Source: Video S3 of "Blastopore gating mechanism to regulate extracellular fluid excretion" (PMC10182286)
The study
The authors measure the pressure of the fluid in the archenteron (the embryo's internal cavity) with glass microelectrodes, and combine this with physical perturbations and imaging to ask how release of the fluid through the blastopore, the cavity's posterior opening, is controlled.

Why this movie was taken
It is a check on the pressure-measuring method. It is a lateral view of one embryo with fluorescently labelled archenteron fluid (in the methods, 10 kDa Alexa Fluor 568-dextran injected into the cavity, vitelline membrane removed, embryo lying on its side in a hollow in agarose, in a buffer matched to the fluid's electrical resistance). A microelectrode (tip about 7 µm) is inserted. Single greyscale panel; brightness presumably reports the labelled fluid. The file opens with a title card. A clock in seconds is printed at lower right; t = 0 is when the microelectrode enters the archenteron. Exact stage, embryo orientation, frame interval and scale are not stated.

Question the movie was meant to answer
What, if anything, happens to the labelled fluid when the microelectrode is inserted and afterwards?

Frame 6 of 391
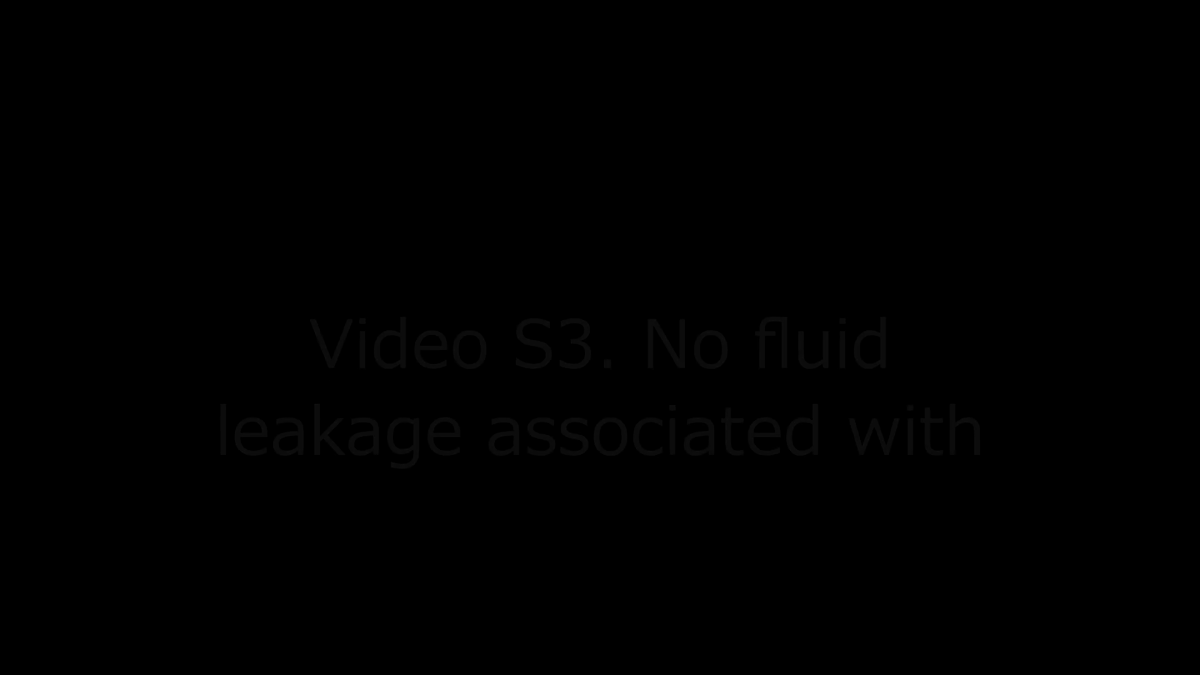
The archenteron of an early Xenopus embryo is a fluid-filled cavity that forms during gastrulation as the blastopore lip involutes. It is lined by endoderm, with mesoderm and ectoderm outside, and it opens to the exterior at the posterior through the blastopore. Epithelia in such embryos are generally thought to move ions and draw water in by osmosis, while cell junctions limit leakage. Fluid held this way presses on the surrounding tissue, and its pressure should depend on the balance between inflow, the stiffness of the wall and release through the blastopore.

The experiment pushes a tip about 7 µm wide through that wall. If tissue seals around the glass, the 10 kDa dextran should stay inside and the measured pressure should be close to the native one. A poor seal would probably show as a plume at the puncture, and a disturbed blastopore as dextran escaping there instead. The dextran follows bulk fluid, so a very slow seep, or water and ions crossing cells, could go undetected.

The embryo's state cannot be judged yet, because this frame holds only a title card that is still very faint. Its legible words, "No fluid leakage associated with", point to the authors' conclusion, which the movie must support.

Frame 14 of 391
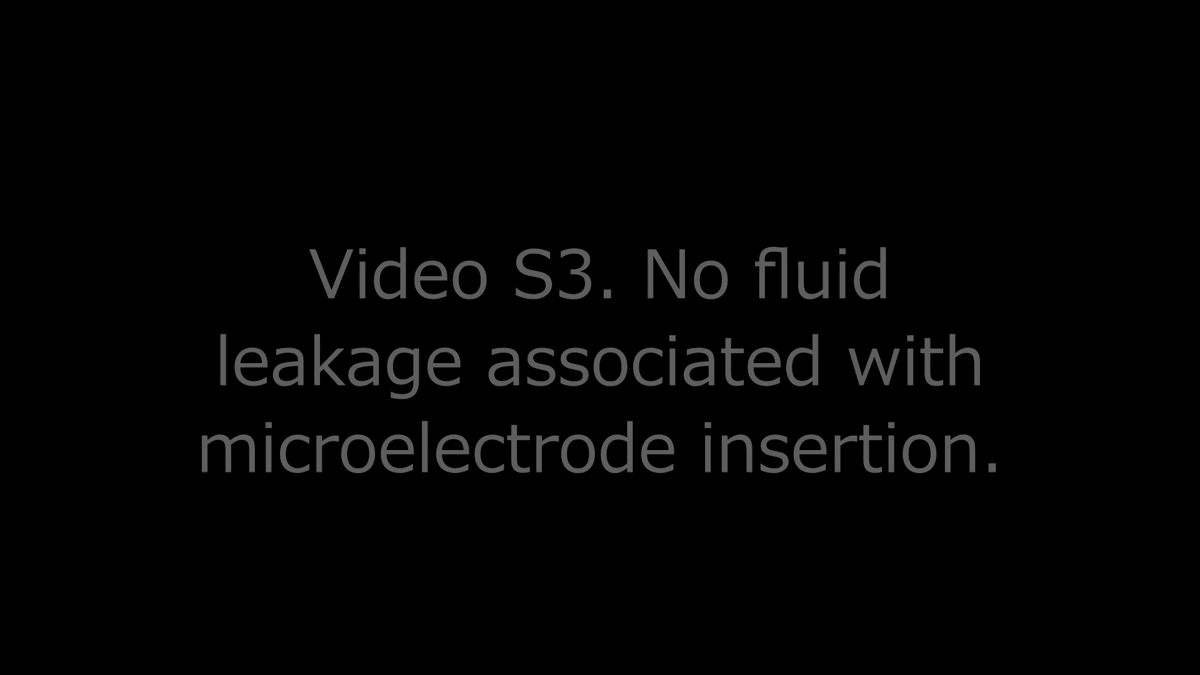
The embryo is still not in view, so nothing can yet be said about how its archenteron wall or blastopore responds. The title card has grown brighter and now reads in full "No fluid leakage associated with microelectrode insertion."

The full claim concerns escape caused by the electrode, which is narrower than saying the cavity never loses fluid. An embryo may release fluid through its blastopore on its own, so timing and place will matter. Loss beginning at t = 0 or around the glass would probably implicate the puncture, while later loss at the blastopore could be either natural release or a delayed response to the disturbance. The dextran signal before insertion is therefore the baseline to look for.

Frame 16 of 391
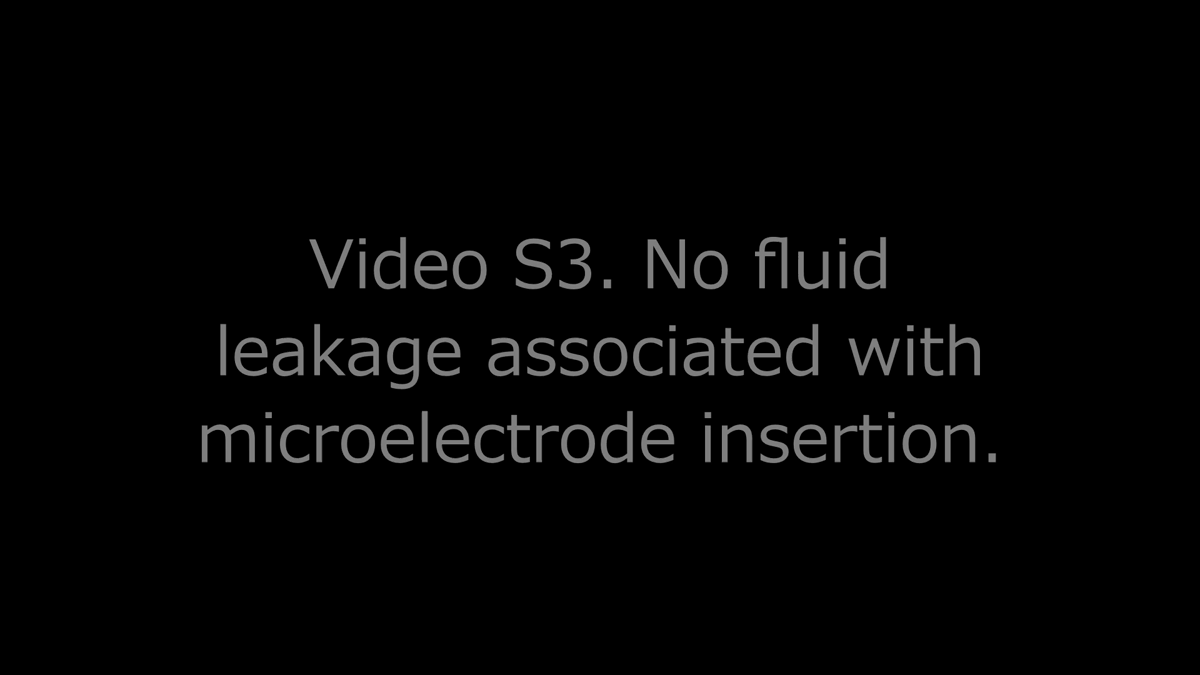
The embryo has still not appeared, so this interval says nothing about its archenteron fluid, its wall or its blastopore. Only the title card is present, growing brighter with unchanged wording, and that brightening is not dextran signal.

The authors' claim therefore remains untested here. When the embryo does come into view, the useful evidence will be whether the cavity holds its dextran before the tip enters, and whether the surrounding buffer stays dark next to the glass and at the blastopore afterwards.

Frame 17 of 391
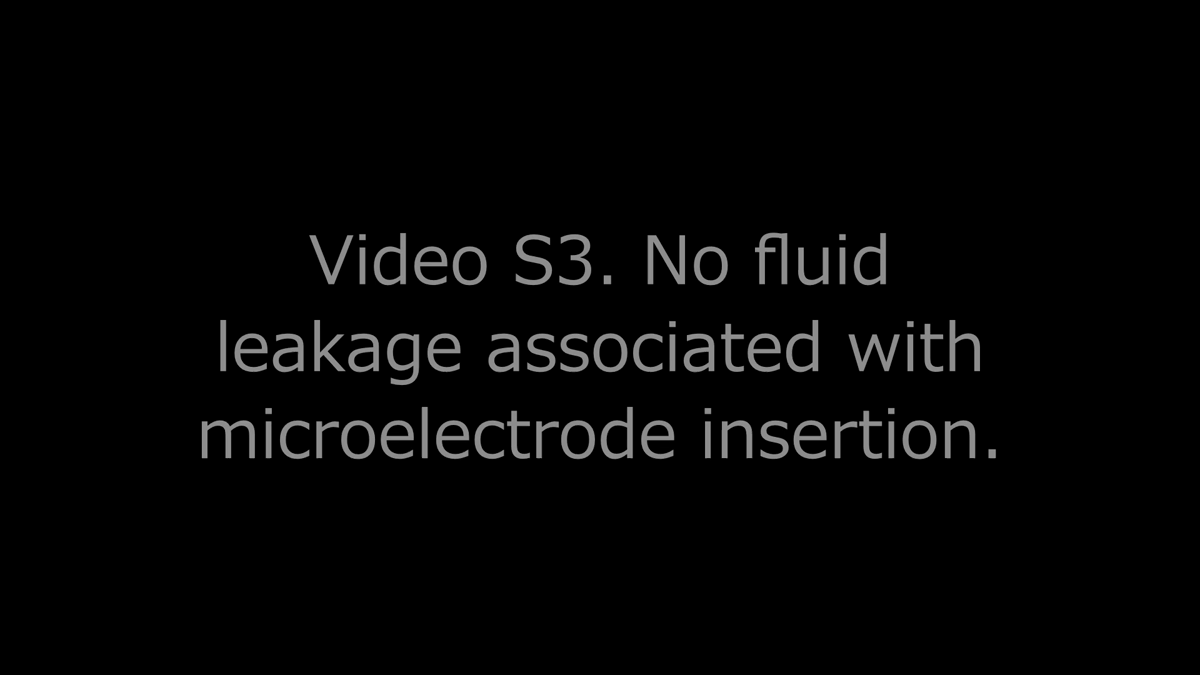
The embryo is still out of view, so its archenteron fluid, wall and blastopore cannot be assessed over this interval. Only the title card is present, slightly brighter and with the same wording, which carries no information about the dextran or about how the tissue meets the glass. The pre-insertion baseline is therefore still missing, and the authors' claim of no leakage associated with insertion remains untested by anything shown so far.

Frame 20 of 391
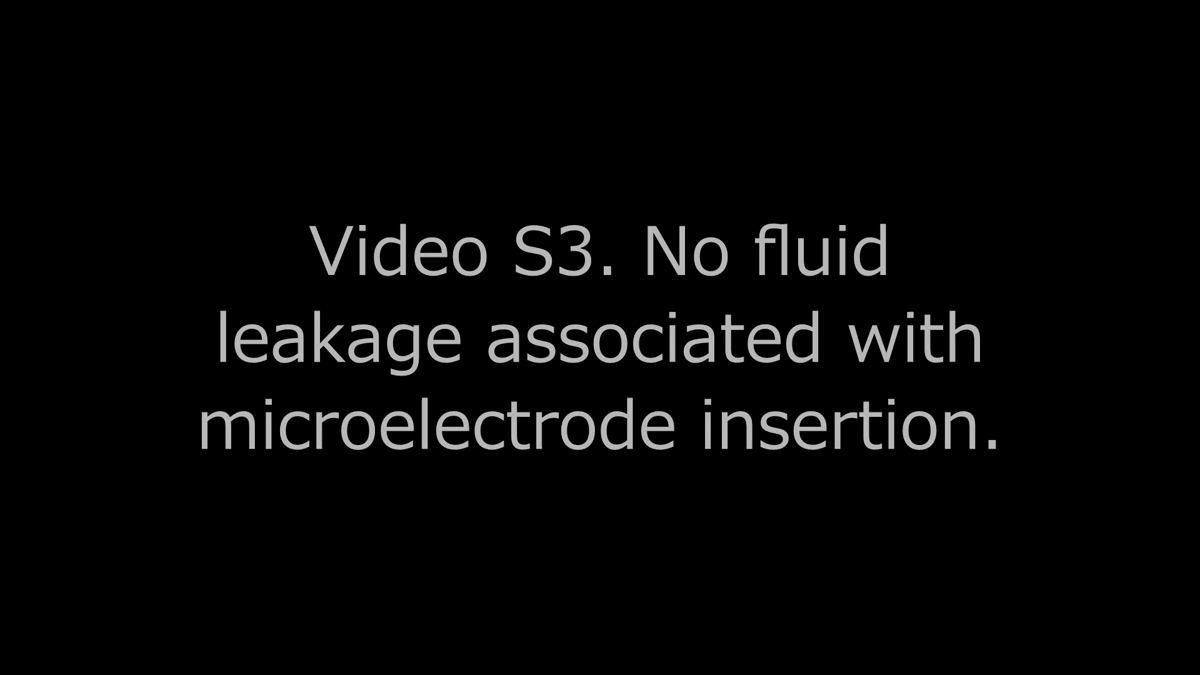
The embryo has still not come into view, so this interval gives no information about its archenteron fluid, the wall around the cavity or the blastopore. Only the title card is shown, brighter again and with the same wording, and no dextran signal or clock is visible. The state of the cavity before the tip enters is therefore still unknown, and the claim that insertion causes no leakage still rests on the authors' statement alone.

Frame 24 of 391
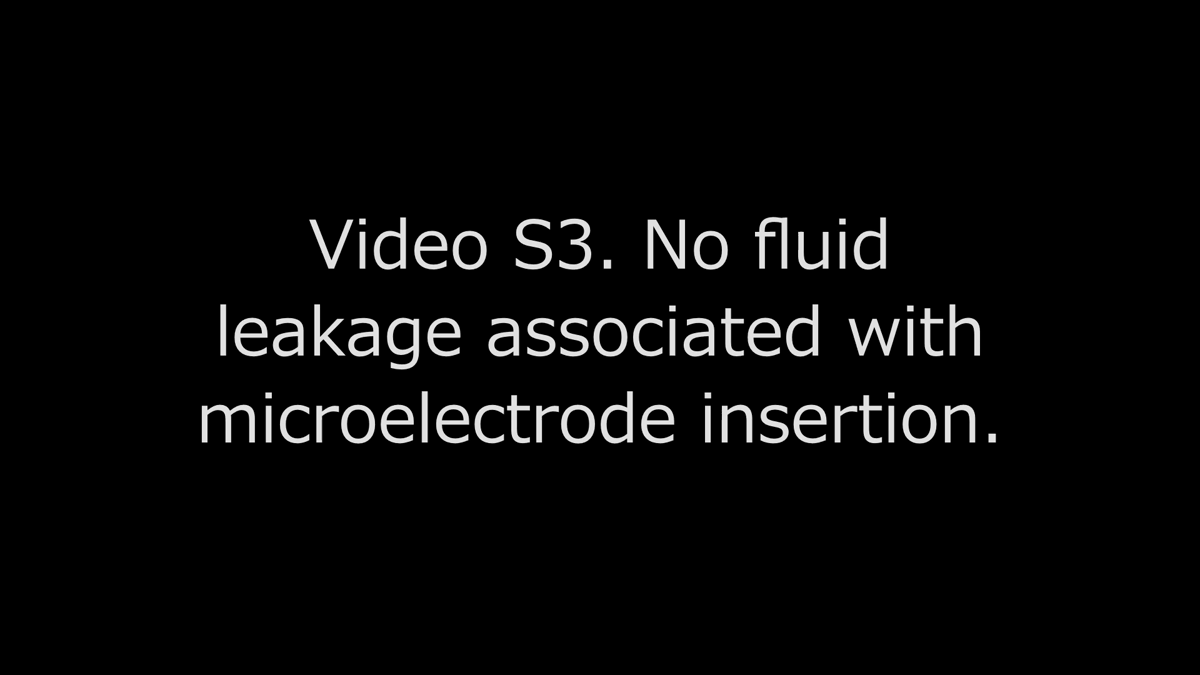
The embryo is still not shown, so nothing can be said over this interval about its archenteron fluid, the seal its wall might make around the glass, or the state of its blastopore. Only the title card is present, nearly at full brightness with the same wording, and there is no clock or dextran signal to mark time before or after insertion. The baseline before the tip enters is still missing, and the claim of no leakage remains the authors' statement, not yet something this movie has shown.

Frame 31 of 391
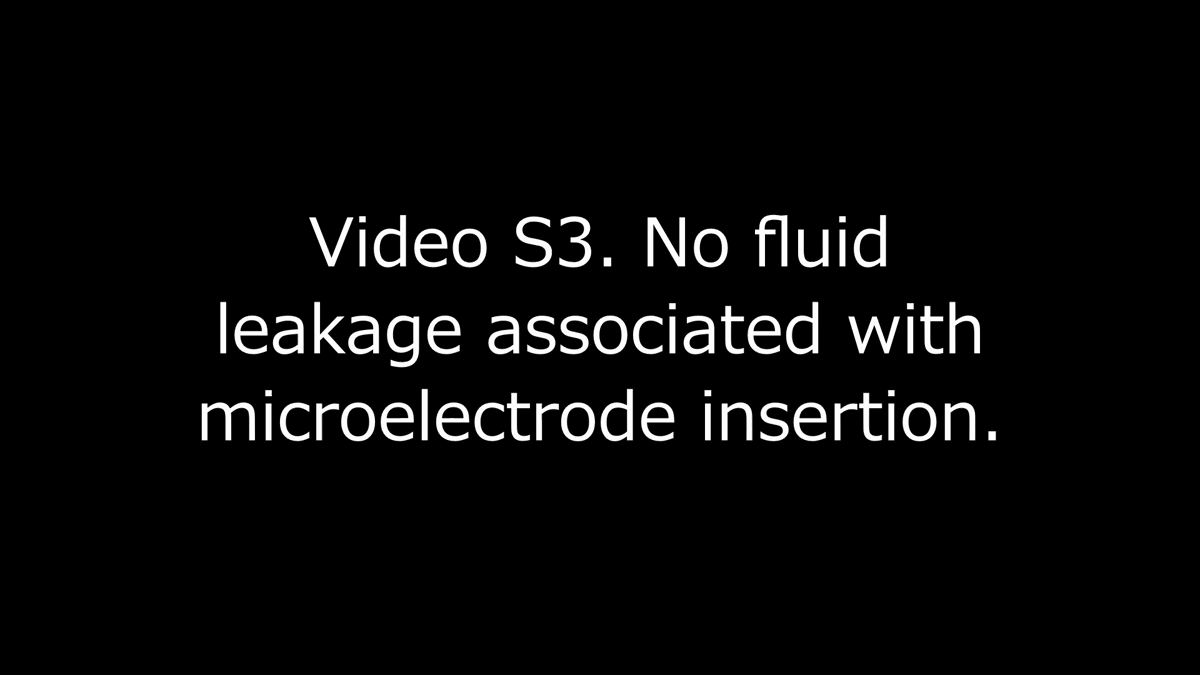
The embryo has still not come into view, so this interval tells us nothing about how well its archenteron holds fluid, how its wall meets the glass, or whether its blastopore is open or closed. Only the title card is present, now at or close to full brightness with the same wording, and neither a clock nor any dextran signal has appeared. No experimental time can be read from these frames, so the absence of a plume here is not evidence that the cavity is sealed. The baseline before the tip enters is still needed to judge the authors' claim.

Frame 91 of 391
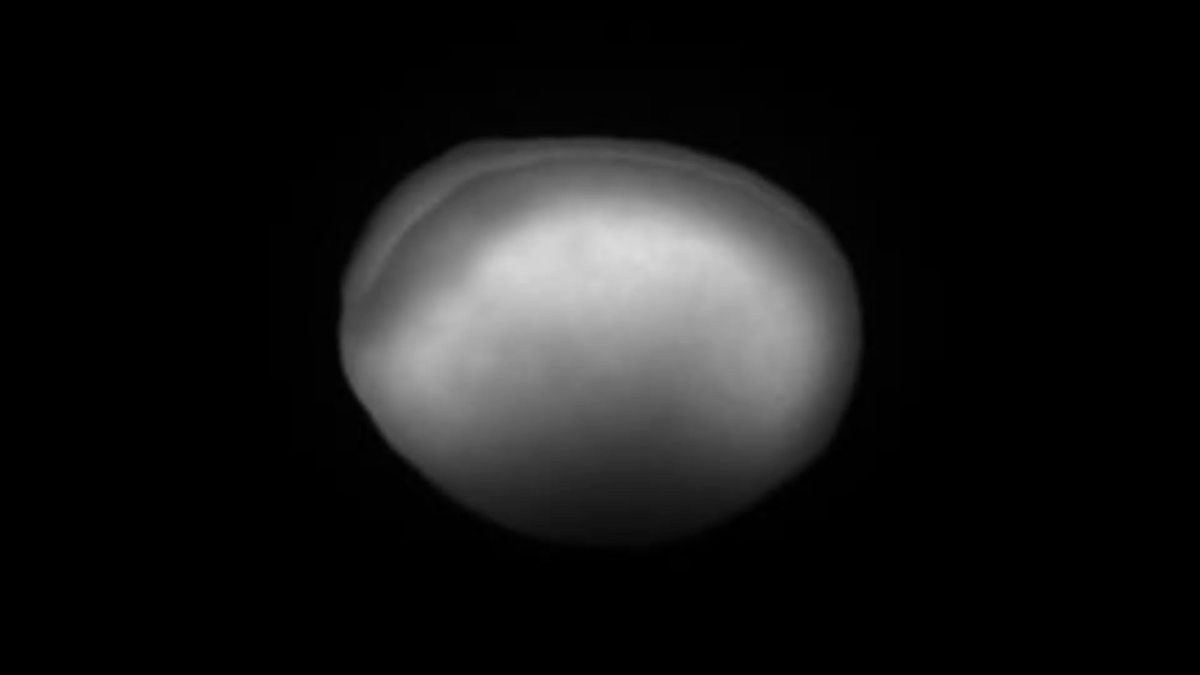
The embryo is now in view, and its archenteron is holding labelled fluid: dextran signal forms a broad arch inside the body, while the surrounding buffer carries only a faint even glow, with no visible plume. The wall and blastopore are therefore not releasing enough dextran to detect at this moment.

The dim mass beneath the arch is probably yolky endoderm, which in Xenopus forms the thick archenteron floor, so dorsal is likely uppermost. The ridge along that side could be a neural fold, suggesting a neurula. The tapered end, where the ridge swings widest from the dorsal outline and dextran reaches close to the surface, is probably the head. In this study's other side-view movies, embryos of much the same outline release fluid from the opposite, rounder end, so the blastopore probably lies there. Neither identification is certain. Scattering through tissue blurs the signal, so its edge does not mark the lining exactly.

Neither the microelectrode nor a clock can be made out, so this may be the missing baseline but cannot be confirmed as pre-insertion. It does not yet test whether the tissue seals around the glass.

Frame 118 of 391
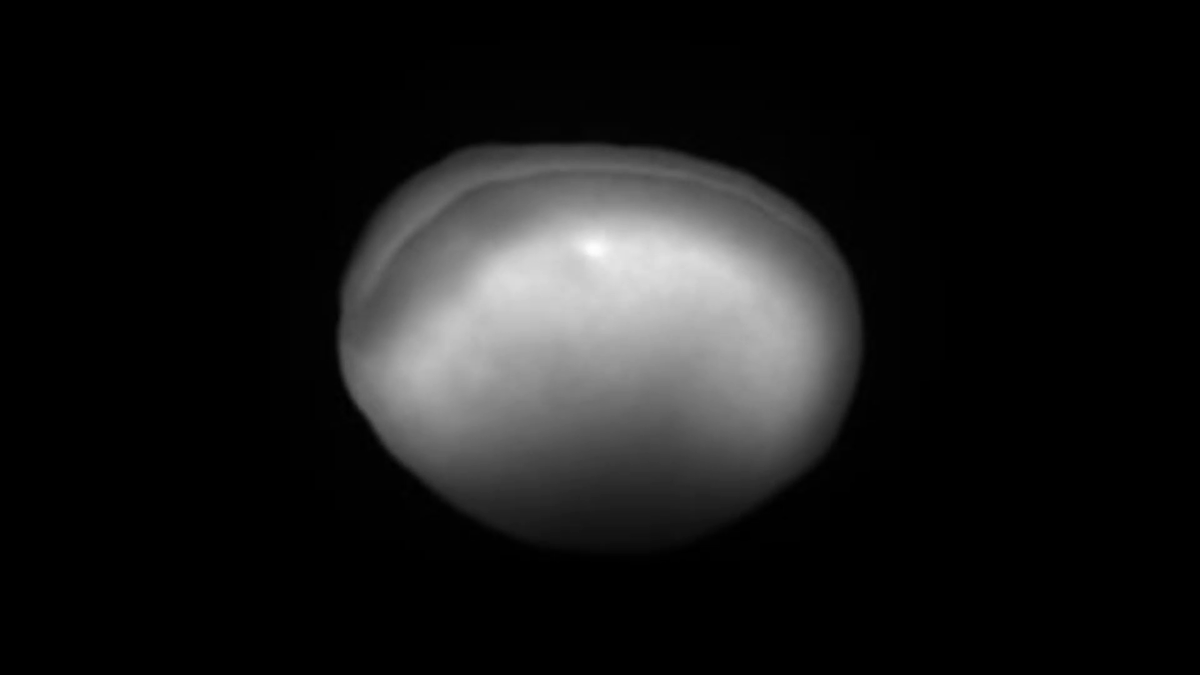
The archenteron first keeps its dextran steady, with an unchanged arch and dark buffer, and then the embryo is abruptly disturbed, probably by the microelectrode meeting its flank. Late in the interval a small, intense spot appears near the dorsal edge of the cavity. At the same time the whole body shifts slightly ventrally, and the dorsal ridge moves as if the embryo has rolled a little under a push. The steady stretch beforehand is therefore probably the missing pre-insertion baseline, although no clock is visible to confirm t = 0.

The spot could be labelled fluid seen through tissue thinned or pierced by the tip, light gathered by the glass, or a little dextran escaping toward the viewer, which would overlie the bright cavity and be hard to recognise. No plume reaches the buffer, and the arch neither collapses nor clearly dims, so no large loss is evident. Whether the spot spreads or fades should help separate these possibilities.

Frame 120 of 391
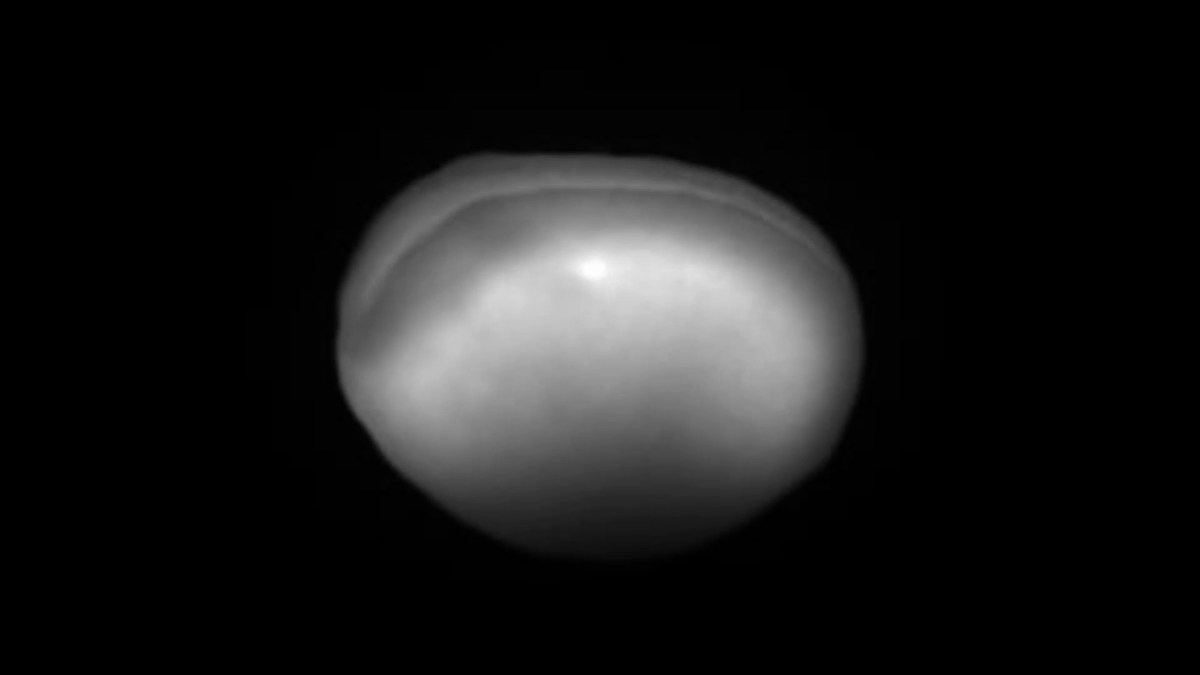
The embryo is still being pushed, sliding ventrally while it also rolls about its long axis, probably because the microelectrode tip is pressing on its flank and has not yet slipped through. The dorsal and ventral outlines move ventrally by a similar amount, while the dorsal ridge and the bright spot travel about twice as far, as expected if the near flank turns under a load. The spot moves slightly further than the ridge, so it probably marks a contact point where tissue is also being dragged a little.

The spot also grows larger as the push continues, although its centre is already too bright for the display to show whether it brightens. This fits tissue being dimpled and thinned over the labelled fluid, or light gathered by the glass. A small escape of dextran toward the viewer remains possible, but the spot stays compact with no trailing streak. The archenteron arch keeps its form and the buffer shows no plume at either end, so the load is not forcing out detectable fluid. With no clock visible, entry into the cavity cannot be confirmed.

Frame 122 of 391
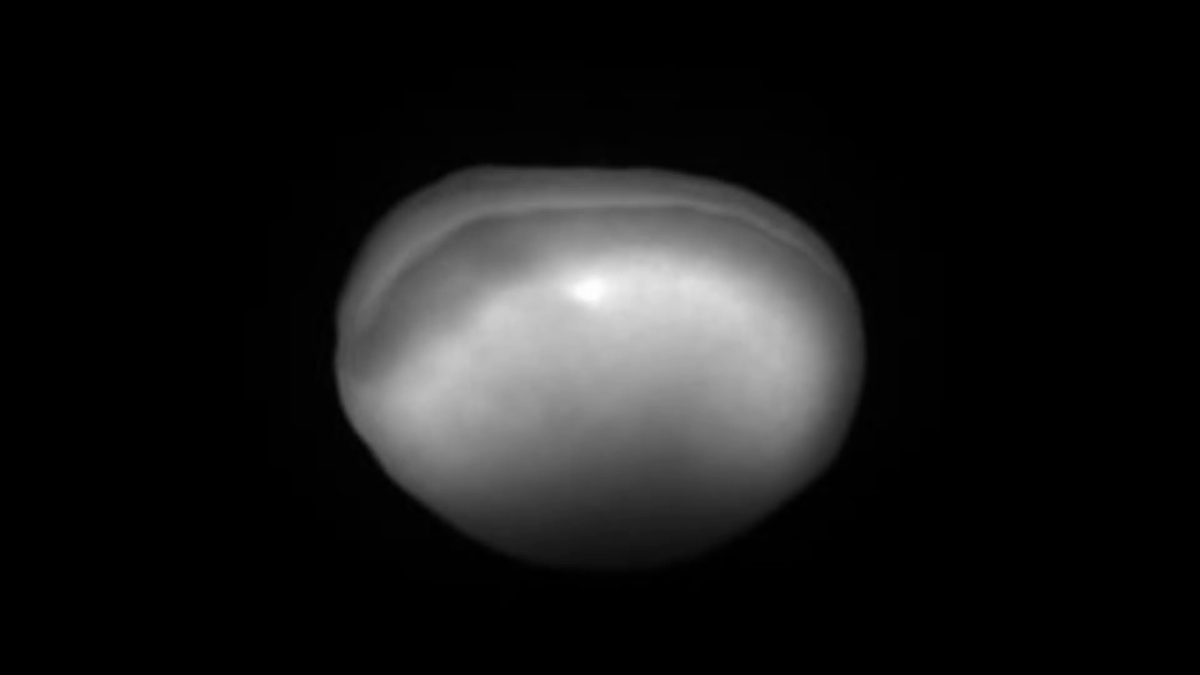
The embryo is still yielding to the probable microelectrode push, by sliding ventrally as a whole as well as rolling. Its dorsal and ventral outlines both shift the same way, the dorsal ridge goes about half as far again and the bright spot furthest, so the gap between ridge and spot widens a little more. That gradient suggests the flank is being dragged and dimpled locally at the contact, on top of the whole-body movement.

The movement continues in the same direction through the interval, with no recoil that would suggest the tip has broken through. The spot widens but stays compact, so thinned tissue or light gathered by the glass still fits better than a jet of dextran, though a small pool facing the viewer cannot be excluded. The archenteron remains filled and no plume appears at the contact or at either end, so neither the puncture site nor the probable blastopore at the rounder end shows detectable loss under load.

